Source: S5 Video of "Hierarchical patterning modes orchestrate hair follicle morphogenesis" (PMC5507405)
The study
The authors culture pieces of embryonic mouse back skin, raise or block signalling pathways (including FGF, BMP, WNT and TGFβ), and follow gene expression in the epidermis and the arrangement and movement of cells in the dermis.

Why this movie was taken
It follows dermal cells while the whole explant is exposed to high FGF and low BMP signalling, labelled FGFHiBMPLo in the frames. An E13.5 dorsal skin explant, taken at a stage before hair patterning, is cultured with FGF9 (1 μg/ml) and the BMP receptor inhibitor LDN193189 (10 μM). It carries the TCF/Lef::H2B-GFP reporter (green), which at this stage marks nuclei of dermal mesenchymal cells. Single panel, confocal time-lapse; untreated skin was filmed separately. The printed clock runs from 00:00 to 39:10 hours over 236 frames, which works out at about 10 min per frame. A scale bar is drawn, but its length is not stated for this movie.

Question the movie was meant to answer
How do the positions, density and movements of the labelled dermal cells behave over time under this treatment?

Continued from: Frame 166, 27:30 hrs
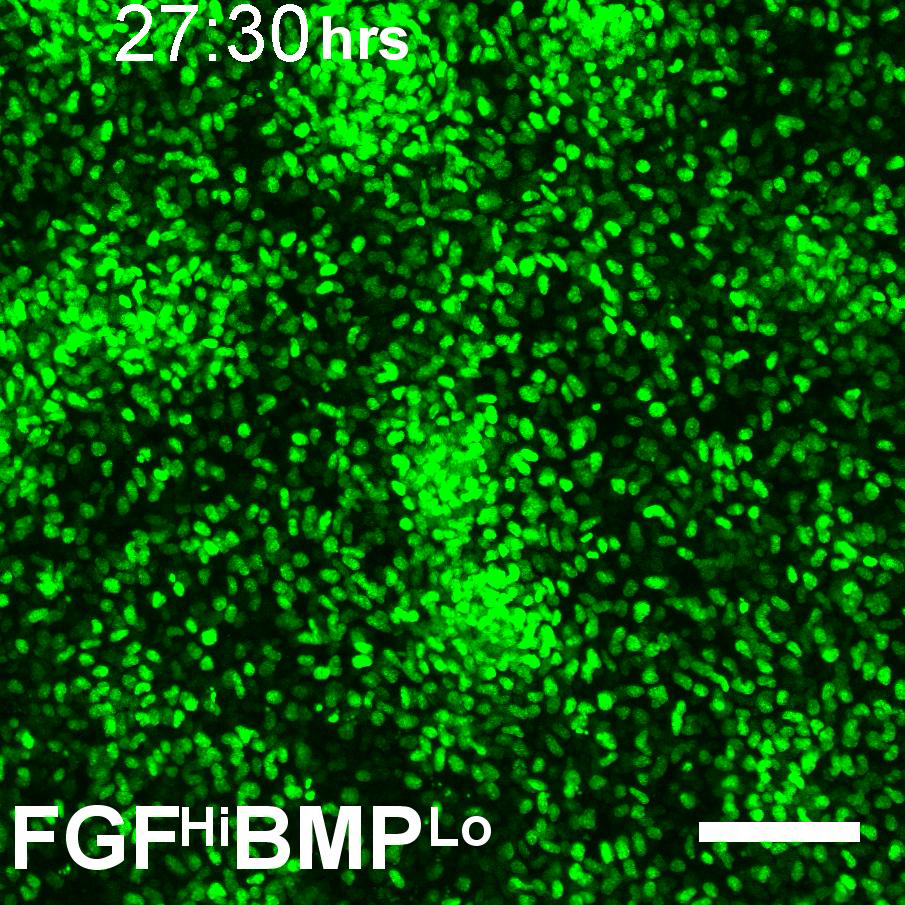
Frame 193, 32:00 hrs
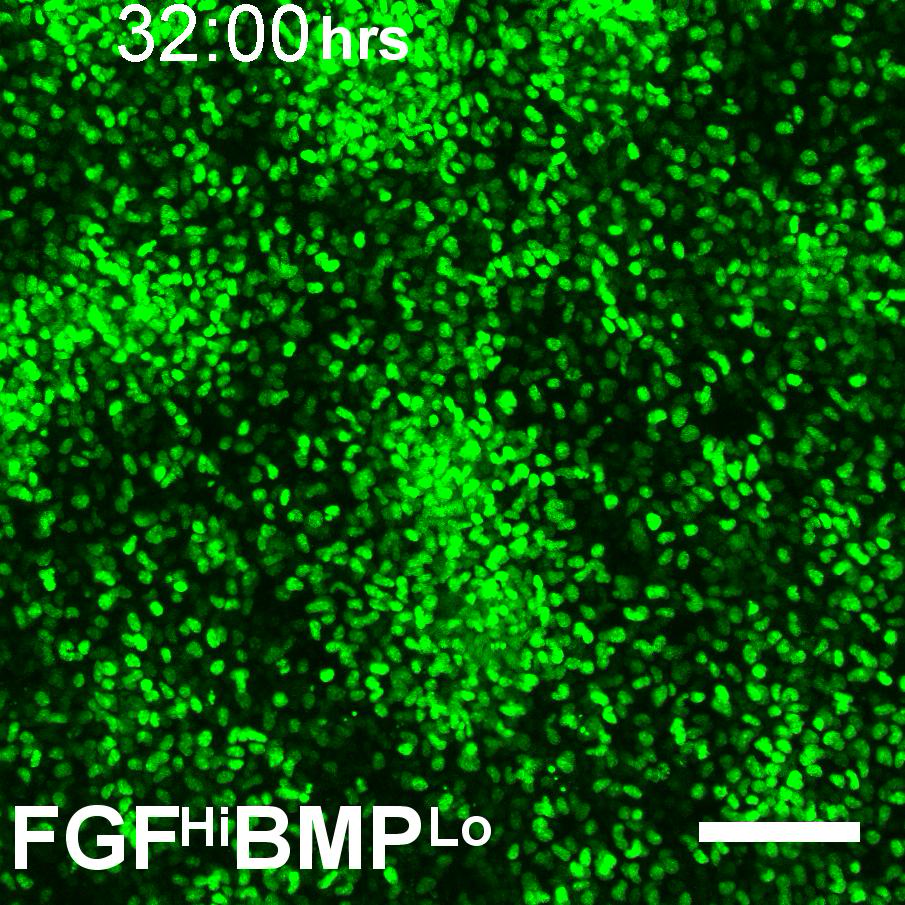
The dermal cells are now joining the central pair into one elongated aggregate. Nuclei fill the neck between about 29:40 and 31:20, until its signal is within a fifth of that in the fainter core, and the two centres stay about 82 µm apart. The lower group's bright core fades, clearly from about 30:30, and the upper core softens slightly by 32:00. This is dimming more than dispersal: the nuclei that can be counted in each core fall only by about a tenth, while those in the lower core become dimmer and hazier with fewer sharp outlines. Part of that core may have moved out of the focal plane, its cells may be lowering WNT/β-catenin reporter expression, or some may be spreading into the neck; mutual attraction alone would explain the filled neck but not the dimming.

The left and upper-margin gatherings hold, and the lower-right cluster partly regathers, so weak sites can fluctuate without disappearing. The mesenchyme to the right of the pair stays sparse, with one gap widening, while the curved row of cells persists. The dermis therefore keeps its coarse pattern of dense and sparse regions even as individual condensates are remodelled.

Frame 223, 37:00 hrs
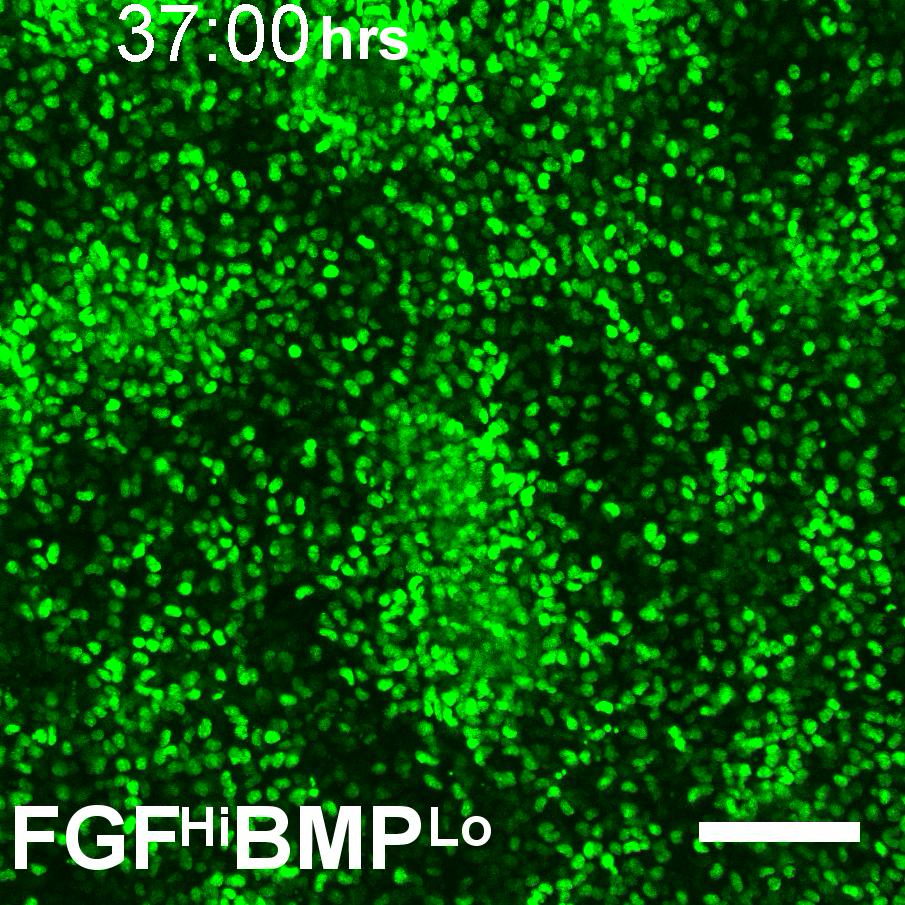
The dermal cells keep the central pair as one elongated aggregate, and its interior is becoming different from its rim. From about 34:30 the dimming spreads to both cores, which turn hazy with few sharp nuclei, while bright, distinct nuclei remain along both flanks. The upper-margin gathering changes faster: by 35:40 its centre is a smooth, dim zone almost without labelled nuclei, within a brighter partial ring. The left gathering softens too.

Dispersed nuclei between the groups stay crisp, so a simple focus shift of the whole explant is unlikely. The packed cells may be thickening into mounds whose centres extend out of the focal plane, or core cells may be lowering WNT/β-catenin reporter expression. For the smooth zone at the upper margin, another possibility is unlabelled epidermis dipping into the plane: condensates in untreated skin acquire a similar dark, smooth-edged area, probably where the follicle epithelium grows down. The movie has no epidermal marker to decide.

The sparse areas beside the pair persist, as does the curved row of cells. The lower-right cluster loosens again while the smaller upper-right knot holds, so size alone does not decide which groups last.

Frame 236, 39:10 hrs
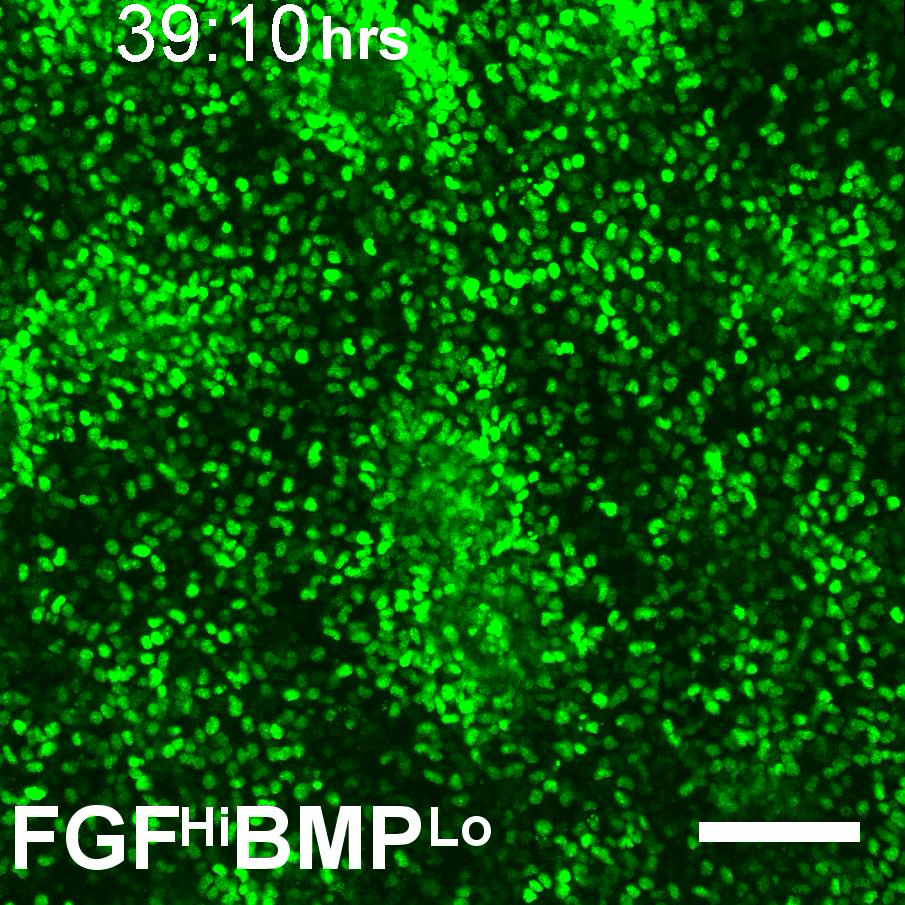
The dermal cells end the recording as a field of unequal aggregates, with the split between dim core and bright rim now strongest at the upper margin. There, bright nuclei crowd a ring around a smooth, dim centre about 40 µm across that stays almost empty of sharp labelled nuclei to 39:10. The central pair remains one elongated aggregate, its cores hazy although a few bright nuclei show within the lower one. The central haze fits cells stacked out of the focal plane, with reduced reporter expression also possible. The smooth-edged zone at the upper margin could equally be unlabelled tissue, such as epidermis, pushing into the plane and displacing labelled cells to its rim.

The lower-right cluster loses its crowd of bright nuclei and leaves a hazy patch, so its late loosening may partly be this same core change rather than dispersal alone. Nuclei between aggregates keep shifting, and sparse zones persist.

Over 39 hours, uniform FGF with BMP blockade has thus accompanied slow, irregular clustering, not uniform packing. That agrees with other work in which mesenchyme under these conditions aggregates by TGFβ-guided mutual attraction (PMC8580425), though this movie tests neither TGFβ nor a residual epidermal cue.

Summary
Dermal mesenchyme can gather into condensates when its cells attract one another, so that small crowds recruit neighbours and deplete their surroundings. Here FGF9 and BMP receptor blockade reached the whole explant, yet the dermal cells clustered only at certain sites. At 00:00 they were dense and unpatterned, and until about 8:50 they wandered without shared direction or lasting foci. Two central crowds were established by 12:20 and compacted by 21:10 as surrounding cells drifted inward at about 0.5-1 µm/h, while broader gatherings grew at the left and upper margin. The central pair moved from about 120 to 82 µm apart, began to bridge by 24:10 and formed one elongated aggregate by about 32:00. Later the cores dimmed, and by 39:10 the upper-margin aggregate was a bright ring around a smooth, dim centre. Mutual attraction probably drives this, perhaps with rising adhesion. In other work TGFβ is the attractant and the epithelium is apparently not involved (PMC8580425); this movie shows neither the signal nor the adhesion.

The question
The movie answers most of it. Labelled dermal cells, dispersed at 00:00, become unevenly distributed: crowds at 12:20, compact condensates at 21:10, bridging at 24:10-27:30 and large aggregates at 39:10. Nuclei in the central groups rise from about 7 to 9-10 per 1,000 µm² of the plane by 18:00, while the surrounding dermis thins only slightly. Single cells can be followed for an hour or more. They typically end about 2 µm away per hour, largely at random, and from 12:20 a weaker inward bias appears around the growing groups, so migration contributes. Cells also divide, and the share of division is not measured. Late core density is uncertain because the cores are hazy. Untreated skin, filmed separately, makes compact, well-spaced condensates by about 10 hours, so clustering itself is not caused by the treatment; here it comes later, closer together and less regular. In the companion comparison FGF9 alone leaves the dermis without clear condensates, and LDN193189 alone gives a strong array of spots, so the irregular pattern belongs to the combination.

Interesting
First, aggregate cores dim while rims stay bright, most sharply at the upper margin from 35:40. The cores may be mounding out of focus or lowering WNT/β-catenin reporter expression, or unlabelled epidermis may be pushing into the plane, as probably happens beside condensates in untreated skin. The change is clear, but its cause is not. Z-stacks with a constitutive nuclear label and an epidermal marker would separate these.

Second, the central condensates approach each other and bridge instead of one eliminating the other. In untreated skin the first condensates lie roughly 200 µm or more apart and later ones about 150 µm, so this pair formed and persisted unusually close together. This could mean that the dermis lacks the long-range inhibition that spaces follicles. I am sure of the approach and bridging, but unsure whether cells mix. Photoconverting one condensate would show exchange, and blocking TGFβ receptors would test attraction.

Third, clustering lags by roughly 9-12 hours, and nuclei at the first sites brighten before they become more numerous there. Reporter activity might rise before recruitment, or cells might first stack in depth, since overlap also adds signal. The lag is well supported and nuclear shape hardly changes during it, but the order of brightening and recruitment rests on small differences. Volumetric imaging with a second, constitutive nuclear label would test it.

